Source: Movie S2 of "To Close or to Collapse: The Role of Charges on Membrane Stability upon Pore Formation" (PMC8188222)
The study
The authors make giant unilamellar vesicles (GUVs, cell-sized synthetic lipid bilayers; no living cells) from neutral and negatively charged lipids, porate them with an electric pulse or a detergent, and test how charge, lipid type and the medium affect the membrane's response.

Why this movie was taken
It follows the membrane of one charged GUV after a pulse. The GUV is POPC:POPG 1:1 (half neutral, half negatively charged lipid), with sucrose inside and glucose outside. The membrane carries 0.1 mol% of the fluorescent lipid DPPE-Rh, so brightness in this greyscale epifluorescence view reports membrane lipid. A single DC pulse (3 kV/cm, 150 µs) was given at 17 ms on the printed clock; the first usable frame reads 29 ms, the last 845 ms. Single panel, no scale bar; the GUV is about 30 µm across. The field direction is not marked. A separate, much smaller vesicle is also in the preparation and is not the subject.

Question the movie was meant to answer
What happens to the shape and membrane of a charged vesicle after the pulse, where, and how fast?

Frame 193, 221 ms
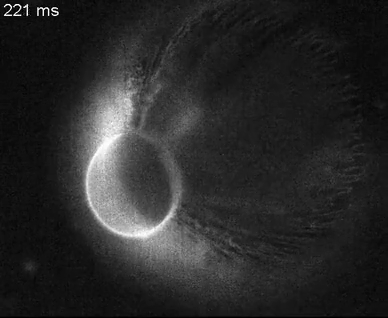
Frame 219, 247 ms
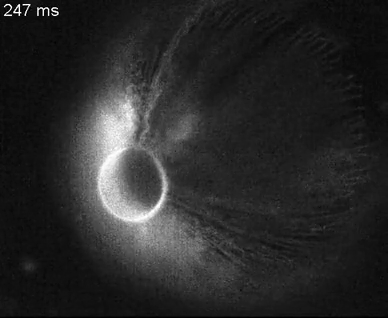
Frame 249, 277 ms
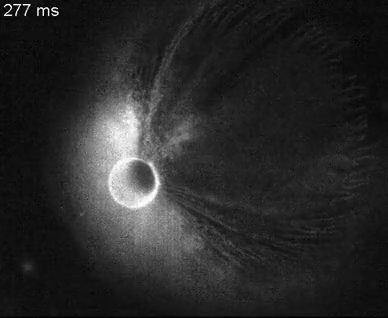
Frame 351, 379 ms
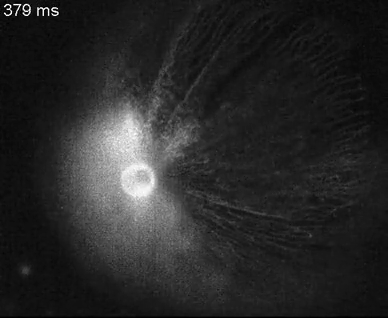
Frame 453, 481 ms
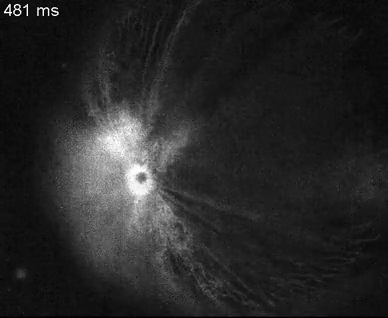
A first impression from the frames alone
Shed lipid ends up behind the closed pole, in an envelope apparently wider than the original vesicle. Seen: the closed wall opposite the mouth moves inward throughout and leaves no lipid behind in the focal plane. Haze nevertheless spreads outward on that side during about 221-309 ms. When focus moves (about 541-657 ms), a dense mesh has a crisp curved edge about as far out as the wall stood near 75-100 ms, and several µm beyond the remnant. A rough circle through that edge is larger than the starting vesicle, while the fringe on the mouth side also lies outside the starting wall. Established: at a depth away from the equator, an undisturbed spherical shell should have a smaller outline, not an equal or larger one. Inference: lipid was not only left where it stood. It either moved or swelled outward (flow, repulsion between charged tubules, sinking sucrose), or a second out-of-plane margin shed lipid on that side. This weakens Note 14's 'tubules where the wall stood'.

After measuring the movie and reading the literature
Shed membrane drifts outward after one vesicle bursts
In this one burst of a charged artificial vesicle, the shed membrane threads moved about one to two micrometres outward, leaving debris wider than the vesicle across its axis but not behind its closed end; why they moved is untested.

The question is whether membrane shed by a bursting charged vesicle stays where the wall stood. What follows is one vesicle, with no depth information, so cause is untested.

The strong form of the finding fails at the place it names. Directly behind the closed pole the mesh margin lies at 140-144 px from the starting centre, inside the wall contour of 77 ms (150-152 px) and of 29 ms (155-161 px). Circle fits gave no reliable larger circle. The envelope is wider only off that axis: about 1 µm outside at lower left, and by eye its crisp arcs leave the frame at top and bottom, at least 311 px against about 256 px for the relaxed vesicle.

The other parts hold. The closed wall retreats sharply from 29 to 87 px by 221 ms, haze then creeps outward behind it by 8-10 px up to 309 ms, and refocusing reveals a mesh there.

Outward motion of shed lipid is seen. Five of seven in-focus mouth-side patches moved out 13-18 px, mostly before 255 ms. Later, best-matched frames around the refocus (541 and 687 ms) show the left mesh shifted by (-5.0,+3.2) px with 3-5% dilation; a synthetic dilation was recovered and a pure shift gave none. A blurred blob at far right moved the other way. A free satellite, first drawn inward, moved outward after about 230 ms at similar speed to the mesh. This favours fluid motion over repulsion alone, without proving it. Against a simple story, dilation between these episodes (309-441 ms) is only about 0.4-1.2% and drift dominates, and the later episode coincides with refocusing.

How lipid came to lie behind the pole is unresolved. The pole brightened by about 30% by 101 ms, against 6% in a control arc, then dimmed. Fig S1A shows a second tubule patch at the closed pole of another vesicle. One tilted rim would also serve.

Among two other electric bursts, Movie S1 widens sideways by 14% while its closed end moves inward; Movie S3 does not widen after 381 ms.

The paper shows shell and tubules but does not describe displacement. The useful point is modest: debris outline is not a reliable cast of the original wall.

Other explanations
A. A second out-of-plane lipid patch at the closed pole fed the left mesh (0.4, compatible with transport). For: pole wall brightness 169 to 223 (29-101 ms) while the 125-155° arc goes 154 to 163; haze outside it 35 to 52 at 85 ms; Fig S1A shows such a patch in another GUV. Against: no opening resolved; haze outside the pole then falls to 17.5 by 157 ms.
B. One tilted rim left tubules out of plane, projected to the left (0.45, compatible). For: the mouth is an inclined dark ellipse and haze appears first beside the rim ends. Untested without z.
C. Uniform drift explains the late leftward motion (0.15). Against: 2-5% dilation that a pure-shift control does not give, and the far-right blob moving the other way. For: the common shift is as large as the dilation term, and a downward drift exists at 309-441 ms.
D. Focus change (0.3 for part of the late dilation; likely for the outer haze after 680 ms, where contours jump 10-25 px). It cannot explain the fringe, tracked before the main refocus.
E. Sucrose sinking and spreading: plausible from a rough estimate of several µm/s, untested (0.25 for the late part).
F. Repulsion between charged tubules or tubule unwinding: untested (0.2).

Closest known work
Nearest opened: PMC8188222 (source), same bursting, rim tubules and both-pole tubules in Fig S1A. Left as new: a measured displacement of the shed tubules and the satellite's reversal, in one movie. PMC11481189 (opened at keyword passages): tubules sprout from a retracting rim in light-driven explosion, then merge into one cluster; its model includes viscous losses in the surrounding flow. No debris wider than the vesicle in those passages. PMC10919074 (opened at keyword passages): bursting fractions and edge tension, no debris geometry. Riske et al. 2009 (Soft Matter) is cited there, was not found in PMC and was not read.

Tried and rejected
Circle fits to the mesh: unreliable, not used. Pure drift for the late motion: tested with a dilation fit, synthetic controls and the right-hand blob; mostly rejected. Broad whole-field expansion at 309-441 ms: tested, weak, drift dominates. This also withdraws my earlier reading that right and left strands clearly diverge then. Satellite as focus gauge: it blurs at 110-250 ms while the GUV wall stays sharp, so it probably moved in depth. Detergent and calcium movies as controls: not comparable.

